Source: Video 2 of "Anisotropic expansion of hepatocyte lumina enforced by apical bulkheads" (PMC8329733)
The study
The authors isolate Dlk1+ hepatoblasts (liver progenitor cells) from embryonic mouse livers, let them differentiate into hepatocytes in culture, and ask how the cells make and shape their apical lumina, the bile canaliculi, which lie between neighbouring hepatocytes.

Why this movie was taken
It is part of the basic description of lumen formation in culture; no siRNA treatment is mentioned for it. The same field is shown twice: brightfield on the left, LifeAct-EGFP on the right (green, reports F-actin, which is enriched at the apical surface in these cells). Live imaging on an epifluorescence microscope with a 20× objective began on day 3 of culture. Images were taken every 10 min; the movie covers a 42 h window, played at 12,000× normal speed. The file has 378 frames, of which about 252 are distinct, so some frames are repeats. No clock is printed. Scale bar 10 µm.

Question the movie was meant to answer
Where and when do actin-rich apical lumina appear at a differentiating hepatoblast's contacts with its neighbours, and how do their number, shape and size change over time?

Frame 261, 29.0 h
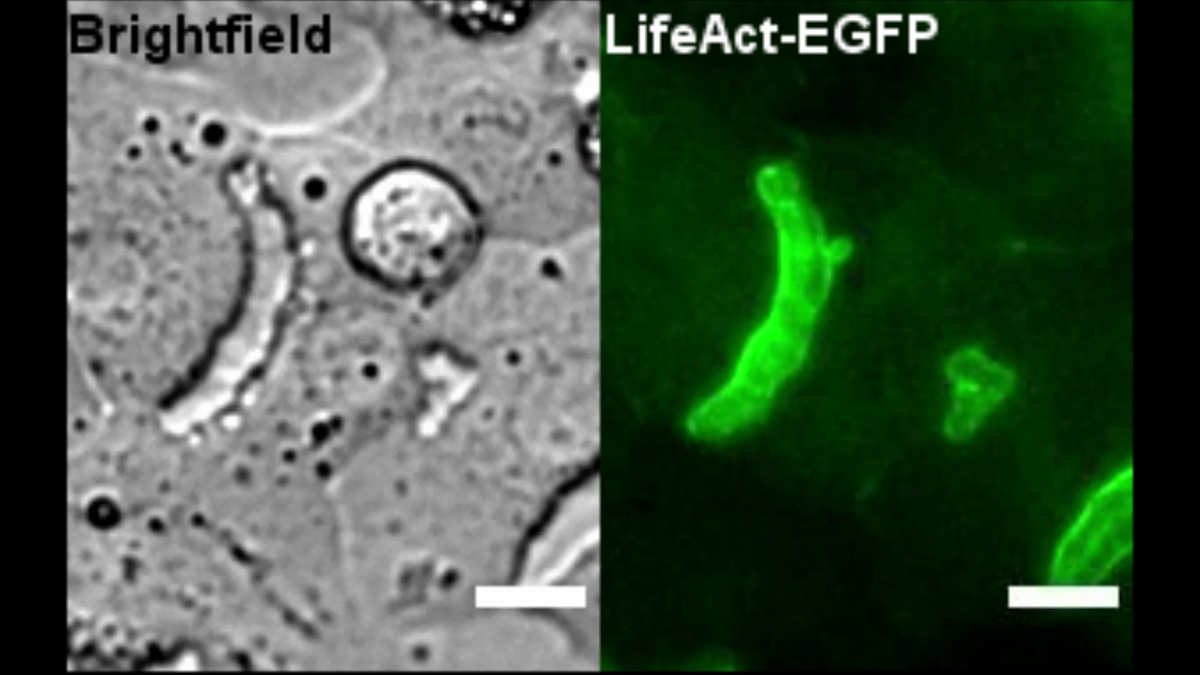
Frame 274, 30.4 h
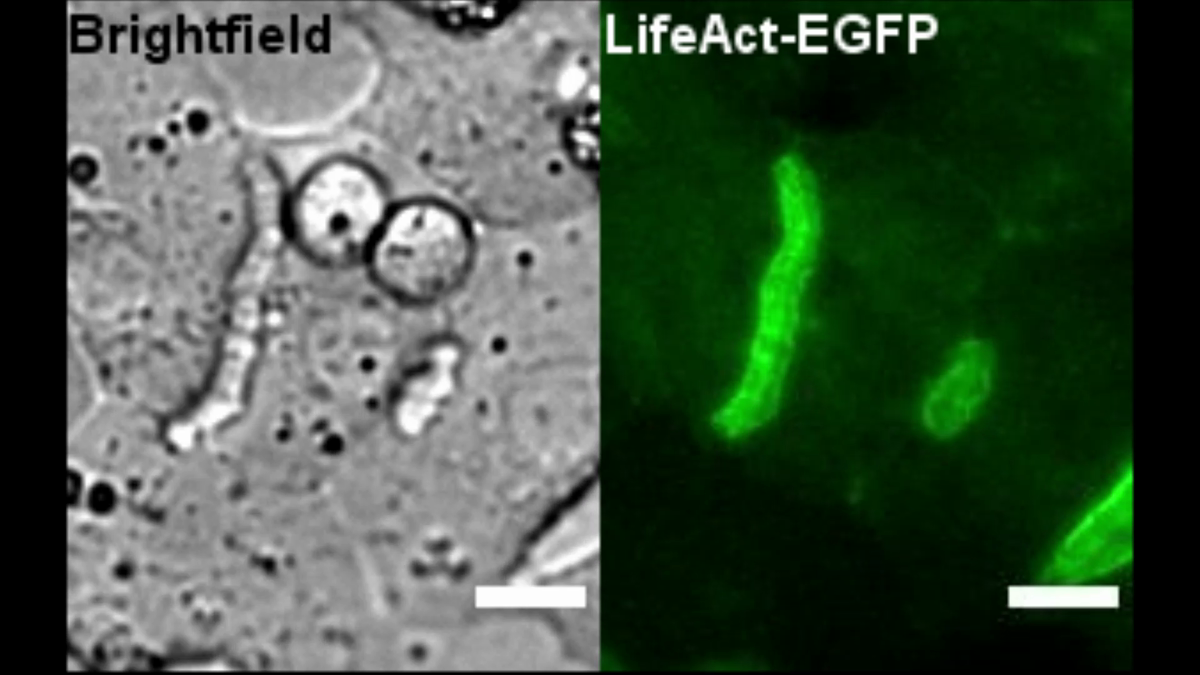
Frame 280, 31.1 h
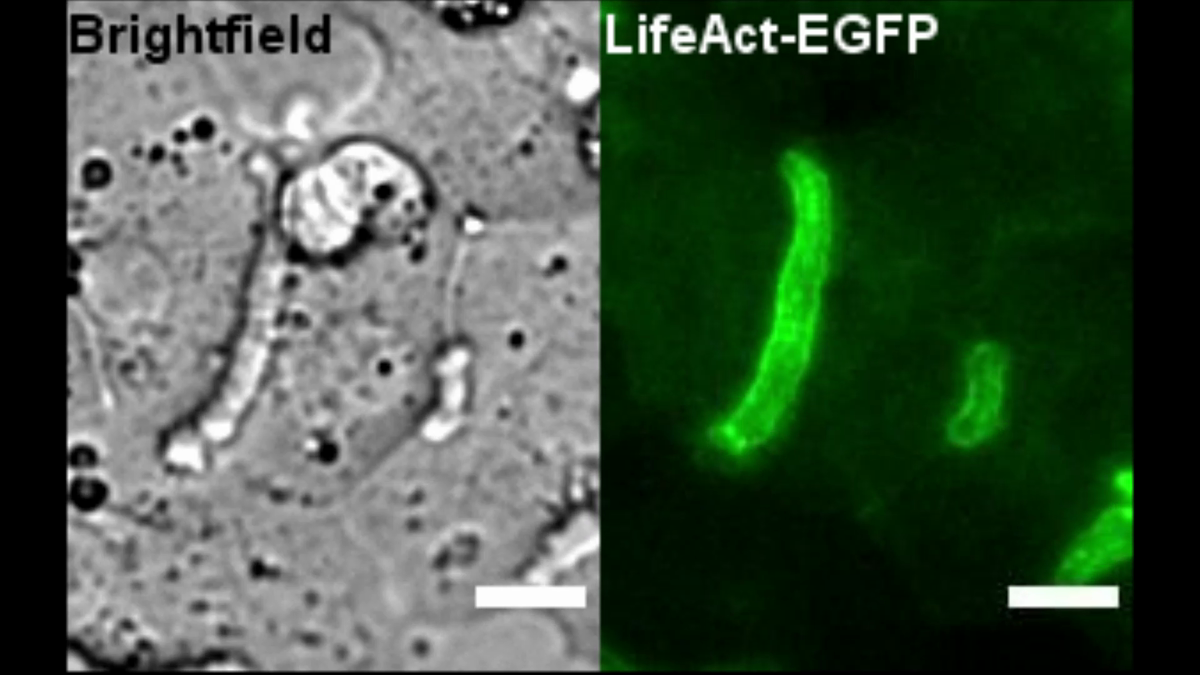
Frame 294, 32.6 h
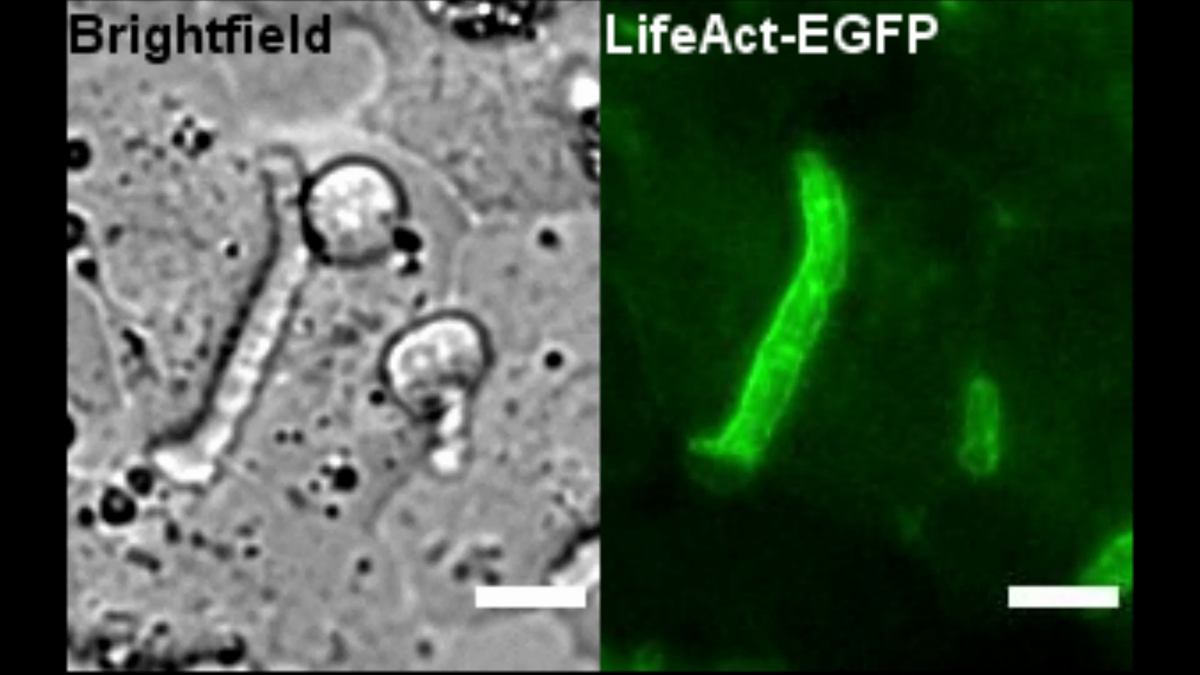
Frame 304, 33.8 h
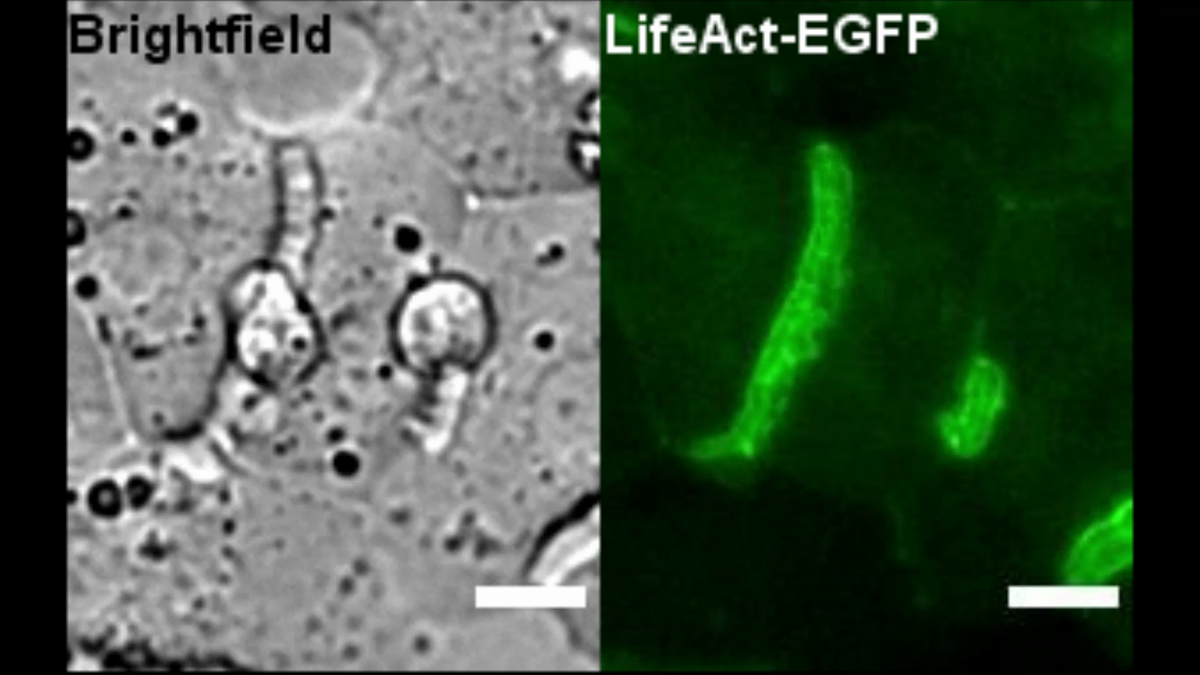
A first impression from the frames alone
Only one of two partner cells has a yielding apical cortex at a shared lumen. Actin-rimmed knobs form again and again on the middle hepatoblast's side, usually retracting within 10-20 min. The opposite wall stays comparatively smooth from 27.4 to 41.7 h (clear at 27.5, 29.0, 34.8, 35.4, 36.0, 39.5, 40.0 h). Both walls enclose the same fluid, so a pressure rise alone should load both; a difference in cortical strength, membrane-cortex attachment or membrane supply between the partners is inferred. The left-hand cell had the higher diffuse LifeAct when the tube formed (about 16-22 h), so reporter dose stabilising its actin is a specific artefact to exclude. Curvature is another: the tube is often convex toward the middle cell, and the more stretched side may yield first. Pressure-driven blebbing of canaliculi is known; this sustained one-partner bias is not explained by the background.

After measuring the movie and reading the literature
One liver cell bulges at a shared channel
At one bile channel shared by two cultured mouse liver cells, small actin-coated pockets pushed into one cell 51 times and into the other once over about 15 hours; why is not known.

A bile canaliculus is bounded by the apical membranes of two hepatocytes. In Video 2 a long canaliculus forms between a left-hand cell and a middle hepatoblast. The first reader saw actin-rimmed knobs forming on the middle cell's side only. Two limits come first: this is one tube, and the test that would tie the behaviour to the middle cell, its second lumen, was equivocal (13 vs 13 large bulges, 36 vs 19 at the lower threshold).

In that one tube the observation holds. After removing duplicate frames and measuring each wall against its own baseline, I counted 51 bulges deeper than 0.8 µm into the middle cell and one into its partner in 88 distinct frames. Two other edge methods gave 25 to 0 and 77 to 1. The left wall is not perfectly still: at 0.3 µm the counts are 193 and 116. Brightfield, by eye, shows a scalloped right and smooth left wall. Fifty of 55 linked bulges were seen in a single distinct frame, so most last less than about 20 minutes, with some sign of persistence or re-used sites. The bias begins by about 24.5 h, earlier than stated.

Several simple explanations fare poorly. Bulges enter the middle cell as often where the tube is flat or convex the other way as where it is convex toward it, although the left wall does respond weakly to its own convexity. Diffuse LifeAct beside the two walls was nearly equal during the events, but the left cell was brighter earlier. Saturation was absent when the bias was strongest. The second lumen shows no rightward excess, against a directional optical fault.

The most economical reading is that the middle cell's wall at this lumen yields more easily, giving short inward blebs. That is inference: pressure, myosin, attachment and membrane supply were not measured, and a tilted interface could hide bulges into the left cell. A third cell at the tube tip also took a slower, larger bulge. None of five other movies gave a usable repeat.

The source paper uses this movie for one cell making several lumina. It describes broad transient bulges elsewhere, not these knobs or a partner bias; its 42 h still shows a nearly smooth tube. Inward blebs are already known: PMC9930133 provokes them by fluid injection and cites Gupta 2017, which I could not open. What is left as new is the sustained one-partner bias, in one tube, cause open. Scoring many two-cell tubes in z with a membrane marker would decide whether it matters.

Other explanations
1. Tube and interface geometry in z (about 20%): if the left cell overlies the tube its bulges could project onto the lumen. For: epifluorescence, 20x NA 0.5, no z; bright spots occur inside the tube. Against: both silhouettes are resolved and 51 vs 1 would need a strong tilt. Not excluded.
2. Actin-rich trafficking structures, vesicle fusion/retrieval or folds rather than blebs (about 12%). For: middle cell looks more granular; EM in the source shows vesicles near bulkheads. No marker separates these. Not excluded.
3. Local perturbation by rounded bodies drifting over the middle cell from about 24 h (about 7%). For: same side, similar onset. Against, by eye only: knobs also occur away from the body (frame 324). Not measured.
4. Curvature (under 3%): right wall displaced >0.45 µm in 9.8% of samples where convex right, 15.2% flat, 13.4% convex left, so it does not drive the bias. The left wall does respond to its own convexity (2.5, 2.1, 7.6%), so curvature may be secondary.
5. LifeAct dose (under 5%): levels equal during the events. But the left cell was brighter earlier (75.8 vs 72.4, frames 220-246; more by eye at about 16-22 h), so a lasting effect is not excluded; background and display scaling are included in these values.
6. Optics, duplicates, saturation (under 3%): duplicates removed; the second lumen in the same field has no rightward excess; brightfield agrees by eye. Saturated pixels 17% in frames 220-246 but 0 in 301-378, where the bias is strongest.

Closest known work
Nearest opened: PMC9930133 (passages opened). Injecting fluid into a canaliculus causes inward blebbing of the apical membrane into the cytoplasm, first bleb at about 20% diameter increase (n = 9 there); it cites Gupta 2017 for inward blebs in cholestatic canaliculi from ruptures in the actomyosin cortex. Same: inward blebs of the same membrane. Different: imposed pressure; the passages found do not compare the two partner cells. Left as new: the sustained one-partner bias without injection, in one tube.
Gupta et al. 2017 J Hepatol: not openable, known only through PMC9930133 and PMC10481669; it may contain a side bias.
PMC10481669 (passages opened): cites bile-regurgitative vesicles; no partner asymmetry in the passages found.
PMC11607689 (passages opened): asymmetry there concerns bile-duct cell fate; no blebs in the passages found.
PMC9944300 (only reference-list passages seen; abstract): model of inverse blebs in endothelium; different tissue.
PMC8329733 (source): transient broad bulges.

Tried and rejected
Opening-based segmentation: too insensitive for rates. Contour method on the second lumen: the outward normal appeared flipped (coloured sides reversed in the overlay), so its counts (4 vs 12; 0 vs 3) are discarded.
Other movies, left vs right of the drawn midline: V3 upper 5 vs 0 at >0.8 µm and 58 vs 17 by contour, but the dim outline breaks up; V3 lower 20 vs 3 but 29 vs 47 by contour, contradictory; V4 lower-left 1 vs 1, 26 vs 13 by contour; V4 main 94 vs 15 (crop cuts the tube end) and 815 vs 995 by contour (outline leaked), both discarded; V1 68 vs 16, includes a broad bulge and poor midlines, discarded. None can be used for or against.
Curvature, current reporter level, duplicates and a common directional optical bias were tested and do not account for the asymmetry.

